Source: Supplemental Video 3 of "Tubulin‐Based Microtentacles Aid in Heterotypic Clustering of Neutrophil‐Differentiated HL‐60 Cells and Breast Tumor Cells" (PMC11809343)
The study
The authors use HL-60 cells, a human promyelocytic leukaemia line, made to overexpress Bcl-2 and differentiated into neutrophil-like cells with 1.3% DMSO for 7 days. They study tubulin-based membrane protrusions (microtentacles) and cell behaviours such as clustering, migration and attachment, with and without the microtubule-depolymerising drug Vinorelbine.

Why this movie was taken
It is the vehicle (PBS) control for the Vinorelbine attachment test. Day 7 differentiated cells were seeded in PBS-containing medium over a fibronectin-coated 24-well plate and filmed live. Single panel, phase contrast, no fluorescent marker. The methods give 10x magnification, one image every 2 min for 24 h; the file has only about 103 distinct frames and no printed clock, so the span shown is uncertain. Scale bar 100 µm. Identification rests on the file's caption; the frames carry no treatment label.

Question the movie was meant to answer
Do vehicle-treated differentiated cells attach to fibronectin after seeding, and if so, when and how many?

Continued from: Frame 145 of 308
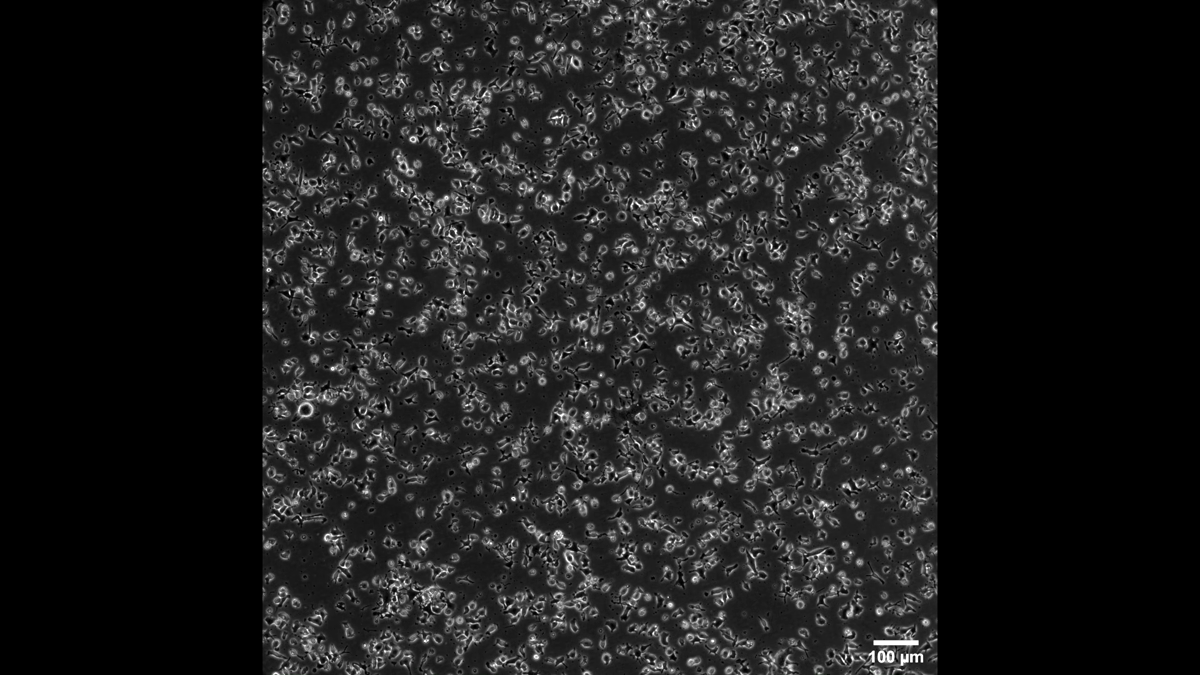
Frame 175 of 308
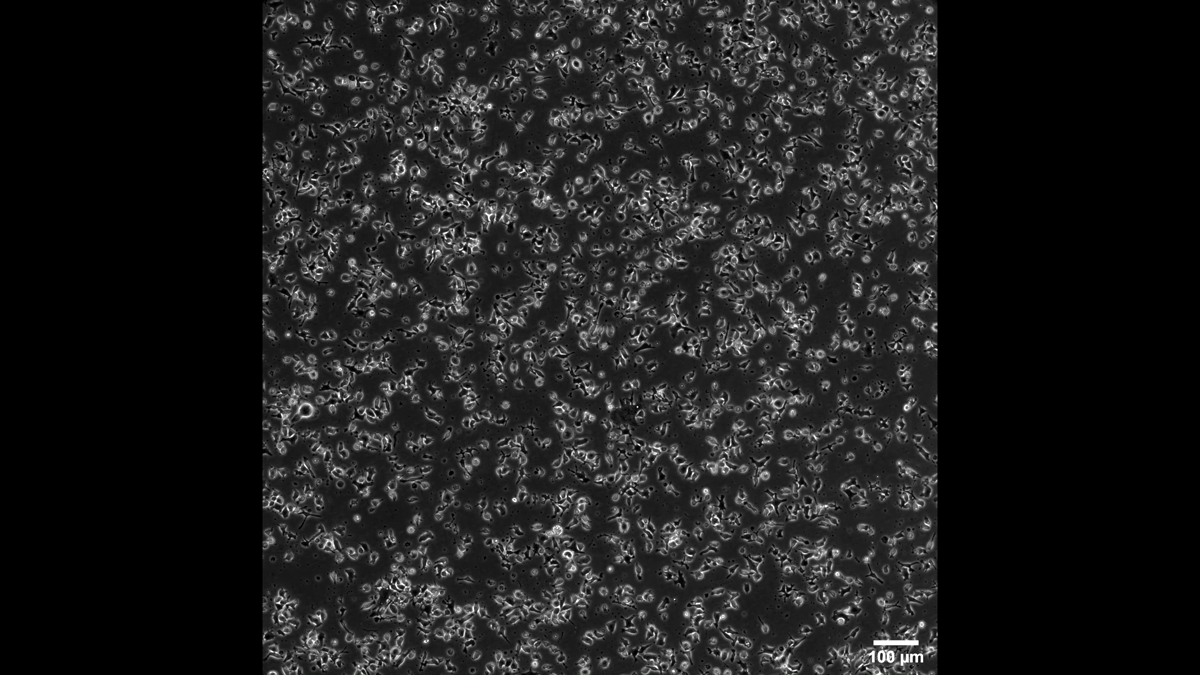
The neutrophil-like cells are staying spread while their groups come apart and re-form: compact round cells are the scarcest so far, yet successive images differ more than in the previous interval. Spreading has levelled off while movement increases. In the central region, a compact cluster present at the start loosens around the first third of the interval and ends as scattered cells and short chains, with no comparable gain in bright, unspread spheres. Its members probably crawled apart on fibronectin instead of detaching, so cell-cell contacts there were weaker or shorter-lived than the hold on the matrix.

Nearby, a three-armed cell and a small triangular cell keep their places while their tips and outlines shift. This fits adhesions that turn over at the margins under actin protrusion and myosin tension. The dense clump in the lower half persists, so dispersal is local.

The knobbly cell shifts by roughly 10 µm, and the very large sphere still does not spread. Beside the knobbly cell, an elongated cell with a thick, bright rim, present from the start of the interval, becomes shorter and rounder late on. It has probably contracted while keeping hold, so an attached cell can partly round up without leaving.

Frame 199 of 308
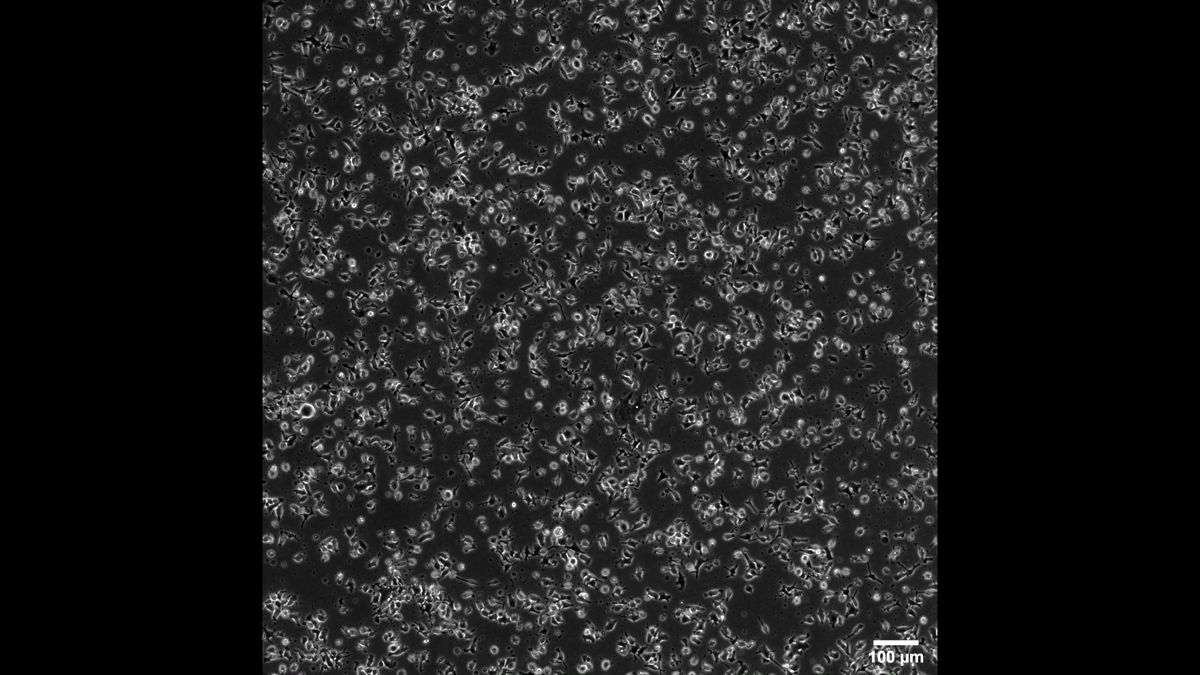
The neutrophil-like cells are still widely spread, but their state begins to shift: they rearrange more from image to image, and compact round cells increase for the first time since early attachment, by about a third from a low level. Static debris keeps its contrast, so defocus is unlikely to explain this. Attached cells are probably contracting as they become more mobile, though late arrival or early death could also add round cells.

Firm anchors remain. Near the centre, a three-armed cell stays put as its arms lengthen mid-interval and shorten again by the end, and a star-shaped cell below it also remains. This is probably actin protrusion and myosin pulling against adhesions that are renewed in place. The giant cell in the lower half is now a very thin, granular sheet about 75 µm across, with short spikes at its edge.

Just above the centre, a few rounded cells sit in a tight clump for most of the interval, then separate, while a denser group forms in the lower half. Cell-cell contacts thus remain shorter-lived than the hold on fibronectin.

The bright rounded cell beside the knobbly one lengthens and shortens without spreading and shifts by about 15 µm. The knobbly cell's creep has nearly stopped, and the very large sphere still does not spread.

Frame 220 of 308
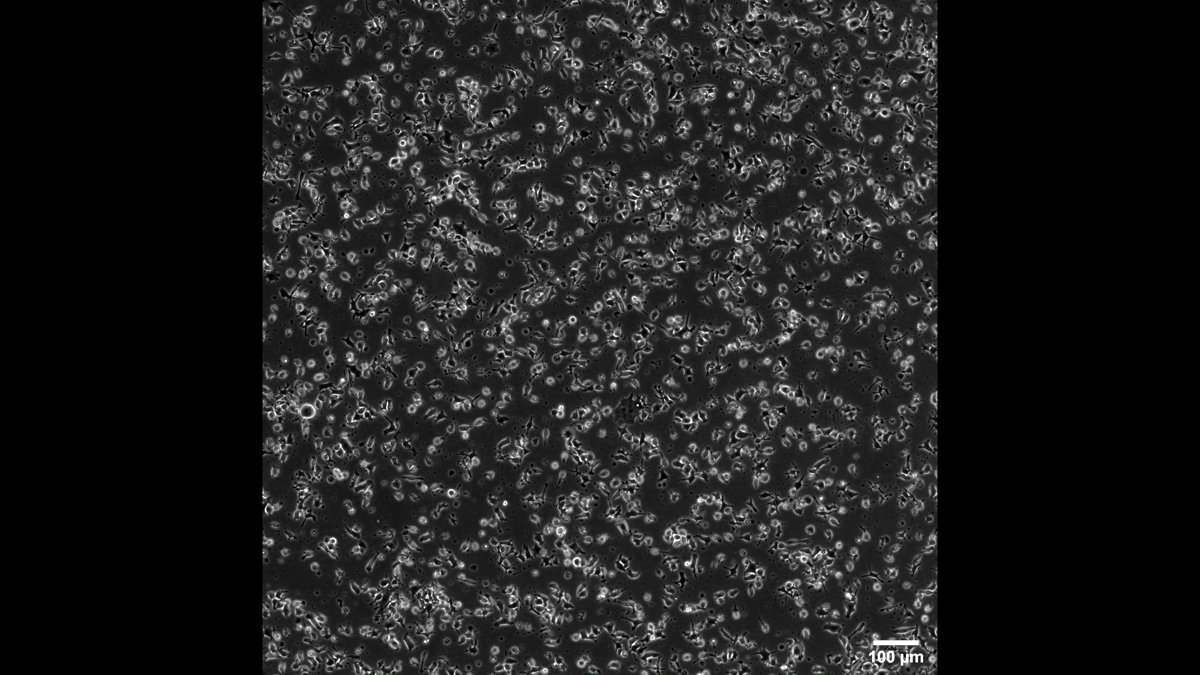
The neutrophil-like cells remain mostly spread but are becoming more restless: they exchange neighbours faster, compact round cells increase by about a fifth, and there is no net gain in spreading. In the lower half, a dark, pointed cell holds its place while its outline shifts, as expected if adhesions are renewed under it. Nearby, a crowded ring of cells opens up after the first third of the interval and ends as scattered pointed cells, yet a compact clump beside it loosens and tightens without dispersing. Local cohesion therefore varies, perhaps with how many members are firmly anchored or adhere to each other. Over the whole field the cells become slightly more evenly spaced, which fits crawling that disperses crowds more than it gathers them.

Near the centre, a tight, bright pair becomes distinct about midway and then stays put. Contraction of attached cells is plausible, while arrival of loose cells or division of a poorly differentiated cell cannot be excluded, since no split was seen. The knobbly cell and its bright neighbour move by only about 10 µm or less, and the very large sphere remains unspread.

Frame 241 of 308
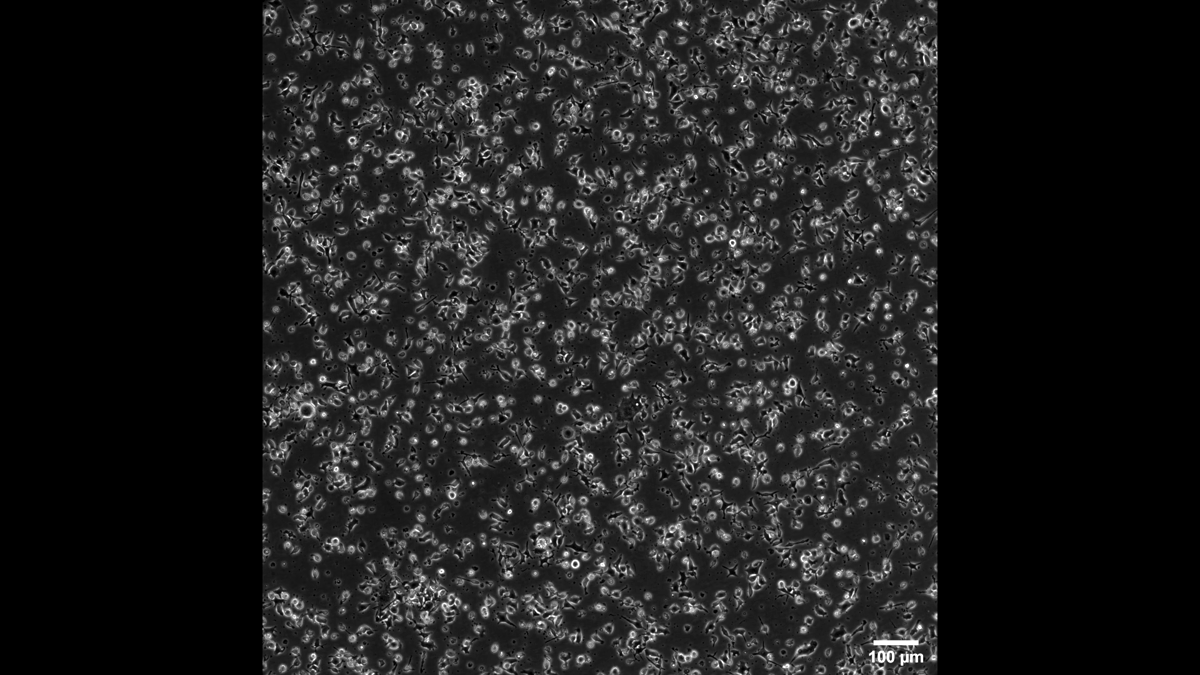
The neutrophil-like cells are turning over contacts faster, and the shift toward rounding continues: compact round cells increase by about a fifth. In the lower half, a file of cells lines up early, persists for most of the interval, then breaks into separate cells by the end. The dense clump below it remains, so weak local contacts dissolve while some groups stay cohesive. A branched cell with a rounded partner largely keeps its place, consistent with adhesions renewed beneath it.

Right of centre, one rounding cell can be followed: an oval, bright-rimmed cell beside a dark pointed one tightens into a sharp ring by about midway and creeps about 20 µm. It was already there, so contraction or weakened adhesion is likelier than late arrival, although early death or preparation for division remain possible. In the lower half, a round cell takes on a dark centre and faint ring. None of these cells shows a clear detachment.

The very large sphere remains unspread. The knobbly cell moves another 40-50 µm, while its bright neighbour rounds into a ring and stays nearly in place.

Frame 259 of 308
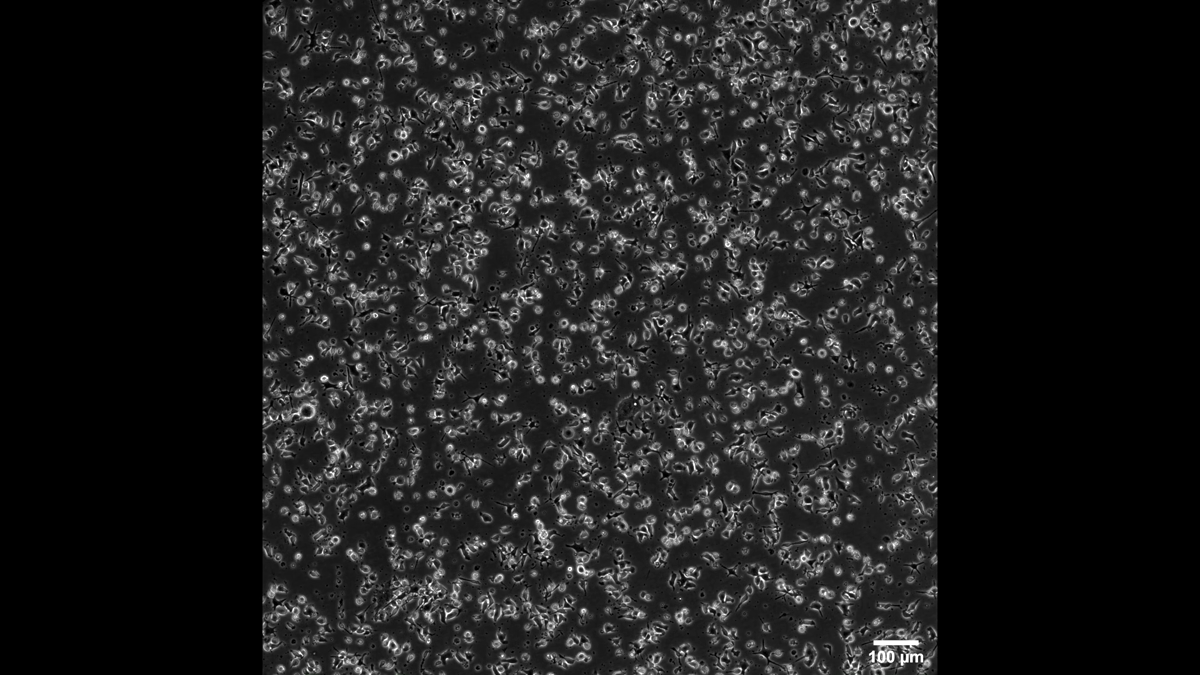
The neutrophil-like cells hold their state for now: compact round cells stop increasing and fall slightly, while exchange between neighbours stays brisk. Right of centre, one brilliant round cell dims and shrinks in place, while another loses some of its brightness and becomes more oval after shifting about 20 µm. Partial flattening onto fibronectin could explain the second; for the first, shrinkage or early death is equally possible.

Several long-standing anchors, including star-shaped cells near the lower edge and a branched cell beside the knobbly one, keep their places, probably because old adhesions are replaced as they release. Near the centre, a crowd of cells thins by about midway, but a neighbouring diagonal group tightens and reshapes without dispersing, and an open patch beside it persists. Local crawling with short-lived cell contacts still fits best.

The very large sphere remains unspread. The knobbly cell creeps by roughly 15 µm and becomes hard to separate from bright cells beside it, while its ring-like neighbour shifts by about 20-25 µm without flattening, suggesting a weak hold.

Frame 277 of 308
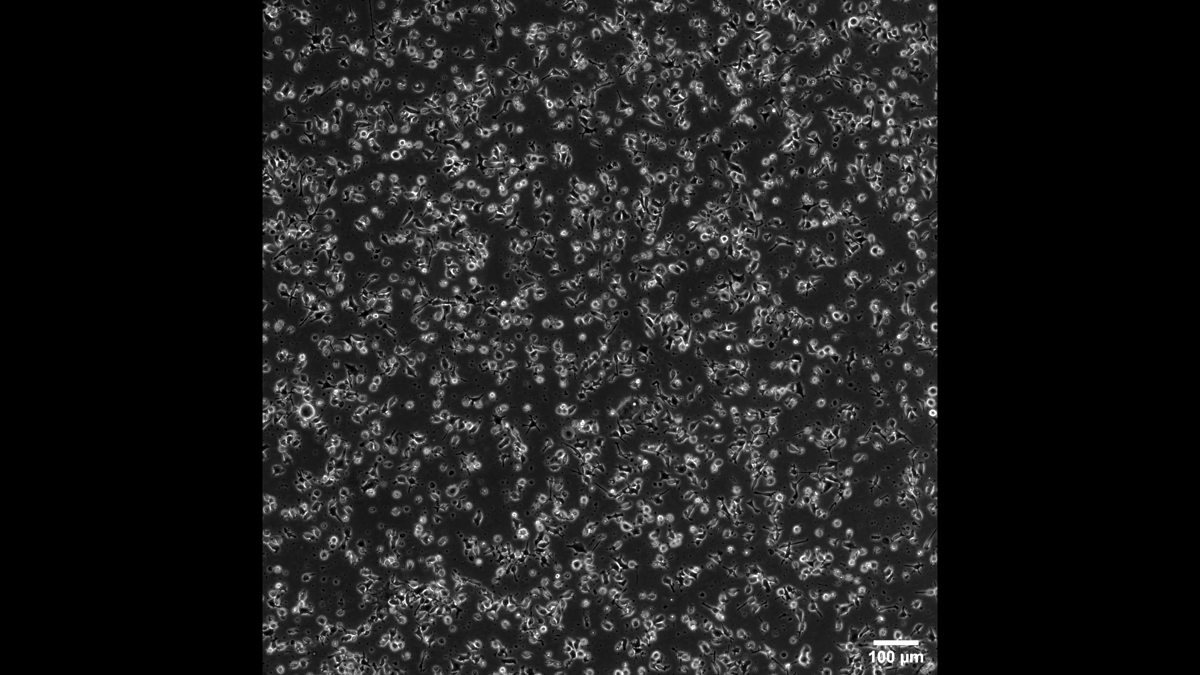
The neutrophil-like cells keep both rounding and respreading, with a small net gain in round cells. The clearest respreading is right of centre: the bright oval cell sharpens to a ring, then from about midway elongates, its bright rim weakens, and it ends as a pointed outline with a dark centre. It has probably flattened again after holding only loosely, although a dark pointed neighbour touches it and may add to the outline. Rounding is therefore reversible for at least some cells, which argues against death in this one.

Above and right of centre, another bright cell becomes a sharp ring early in the interval, then keeps nearly the same place and stays round. It has probably contracted, by myosin or in early death, while keeping some hold on fibronectin. Preparation for division is also possible, but no split is seen. Bright round cells also become prominent at one side of the field, where entry from outside is as likely as rounding.

Nearby, a dark triangular cell and a star-shaped one keep their positions while a compact clump between them and the centre loosens by mid-interval into scattered cells. Cohesion is still local and reversible. The very large sphere remains unspread.

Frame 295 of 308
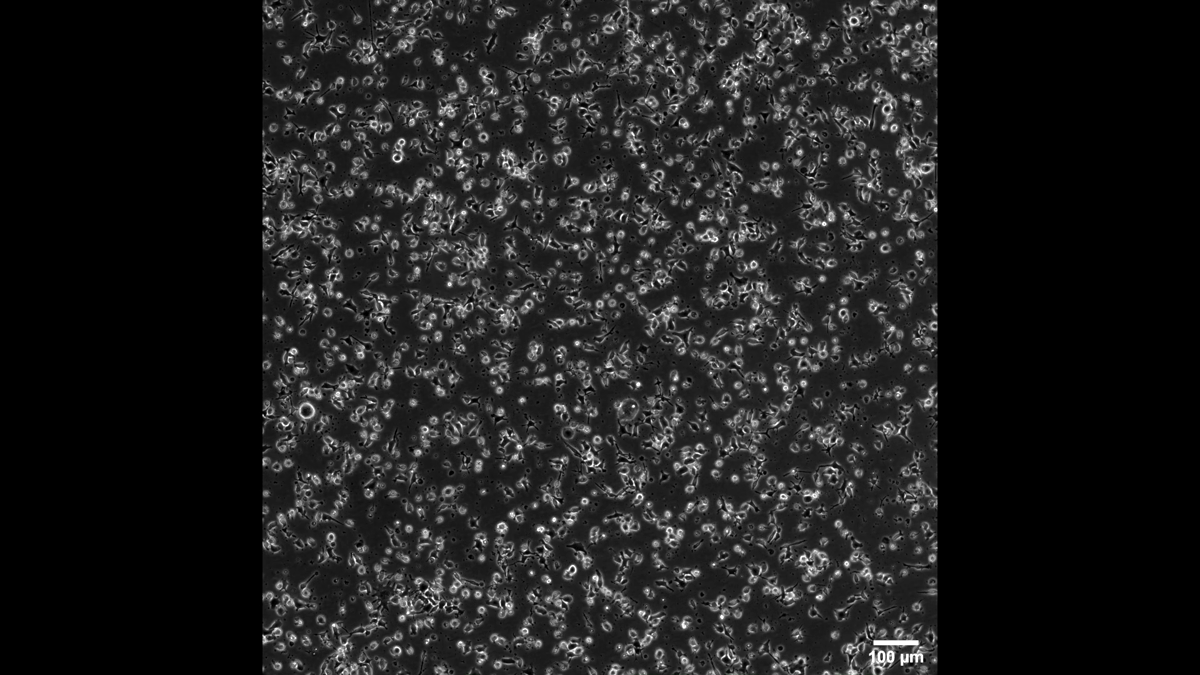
The neutrophil-like cells tilt further toward rounding: compact round cells become about a fifth more common, although pointed, spread cells still hold much of the field. In the lower half, a bright ring-shaped cell keeps its form for about half the interval. A paler round cell then lies at its side, and the two join into a kidney-shaped profile. In the upper left, a bright ring and a smaller bright neighbour remain separate throughout, with a paler cell between them by the end. In both places contact between rounded neighbours explains the pairing better than division, and no cleavage furrow is seen. Incompletely differentiated HL-60 cells could still cycle, but these cells do not show it.

The giant flat cell in the lower half also draws in. Its sheet narrows to about 50 µm and its edge becomes a bright, continuous rim, so its border is thickening, probably as myosin tension outpaces adhesion.

Beside the kidney-shaped pair, a dark, many-pointed cell stays anchored throughout, while neighbouring groups loosen and re-form. Two bright rounded cells at the field's edge persist, so they are not simply passing through. The very large sphere remains unspread.

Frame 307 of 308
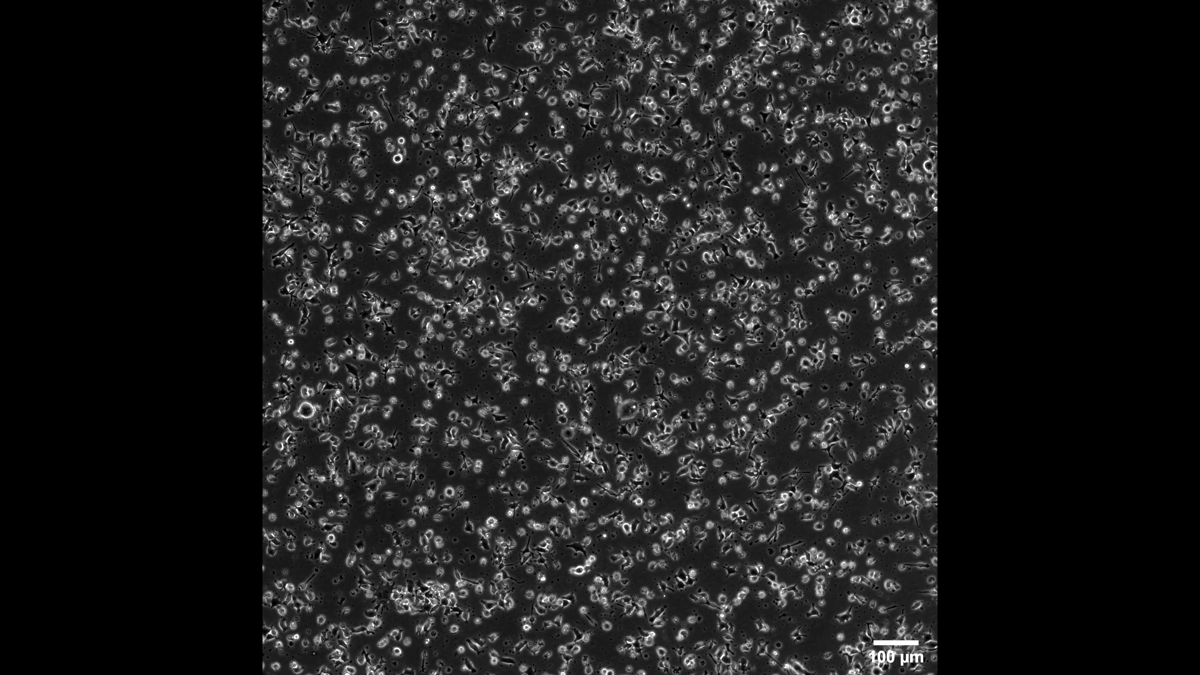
The neutrophil-like cells end the movie attached, crawling and regrouping, with the round fraction no longer climbing but well above its mid-movie low. Dark, many-pointed cells keep their places, including the one beside the kidney-shaped pair, while the long-lived clump in the lower half tightens again and a loose group near the centre gathers more densely. Anchors probably persist by renewing adhesions as their neighbours exchange contacts.

Division gains no support. The kidney-shaped pair becomes more rounded partway through, then ends as an oval ring with a separate bright cell beside it and no furrow between them. In the upper left, two unequal rounded cells stay apart as a paler cell between them shifts. The giant flat cell narrows slightly further, keeping its bright rim. The very large sphere looks more angular as neighbours press against it, but has not spread.

Overall, vehicle-treated cells attach early and gradually, most of the gain preceding the midpoint. They then become more mobile again, and some round up without clear loss from the surface. Microtubule dependence requires comparison with Vinorelbine; exact numbers attached require tracking.

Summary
Neutrophil-like HL-60 cells settle onto fibronectin, where integrins probably bind the matrix while actin flattens the cells and myosin pulls on the new contacts. At frame 1, most cells are round and thick, some still float above focus, and a few are already spread. Compact, bright round cells then fall from roughly 930 in the field at frame 7 to 380 at frame 43, 140 at frame 106 and a low near 100 at frames 175 to 187. Movement falls too: early drift, probably from medium flow, fades, and the cells are quietest near frames 85 to 100. This calm does not last. Exchange between neighbours rises until about frame 241 and then levels, and round cells climb back to about 250 by the end, while cell-covered area hardly changes. Attached cells are probably crawling and contracting more, without clear loss from the surface. Clumps loosen and re-form, and no division is seen.

Real times are uncertain. If the roughly 103 distinct images are 2 min apart, the movie spans about 3.4 h, with frame 19 near 12 min, the quietest point near 1.1 h and the rise in rounding after about 2.2 h. If they sample 24 h, these become roughly 1.4, 7.5 and 15.5 h. The short span is probably closer, because floating cells clear within about six images and cells this size should sink through millimetres of medium in minutes to tens of minutes.

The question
Partly answered. Yes, many vehicle-treated cells attach. Attachment is visible at frame 1, is widespread by frame 19 and gains most before about frame 106; many spread cells remain to frame 307, though some round up late. The best evidence is cells that spread and then hold position while neighbours move.

How many attach is not answered exactly. Compact round cells at frame 106 are about 15% of their number at frame 7, but small, moderately bright round or oval cells remain common and their adhesion is unknown. In the companion movies, scored the same way, about 13% remain for untreated day 7 cells and about 50% under Vinorelbine, while undifferentiated cells stay round almost throughout. This supports microtubules aiding spreading, but it is one field each, with different density and contrast. No wash tests firmness, and no uncoated surface tests dependence on fibronectin.

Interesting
1. Some cells become star-shaped and stay anchored for long stretches, unlike classic single-fronted neutrophils. They may have poor rear release or a macrophage-like state. The behaviour is clear, its cause a guess. Test by tracking cells, then staining for CD11b, CD14, paxillin and tubulin, with myosin inhibition.

2. Two giants behave oppositely. One, in the lower half, flattens early into a spoked star about 70 µm across, becomes a thin sheet about 75 µm across near frames 187 to 211, then draws in to about 50 µm with a bright rim. It is probably a macrophage-like or multinucleate cell. The other, a sphere nearly 30 µm across, barely moves and never spreads; it could be a polyploid or swollen cell, or even a droplet. Test with DNA, membrane and viability dyes.

3. Late rounding and renewed movement rise together, and the untreated day 7 movie shows the same trend. At least one cell rounds up and then appears to flatten again (frames 220 to 277), so rounding is probably often reversible contraction. Medium conditioning, light stress, early death despite Bcl-2 or late arrival could contribute. Test with tracking, annexin V, myosin inhibition and a medium change.

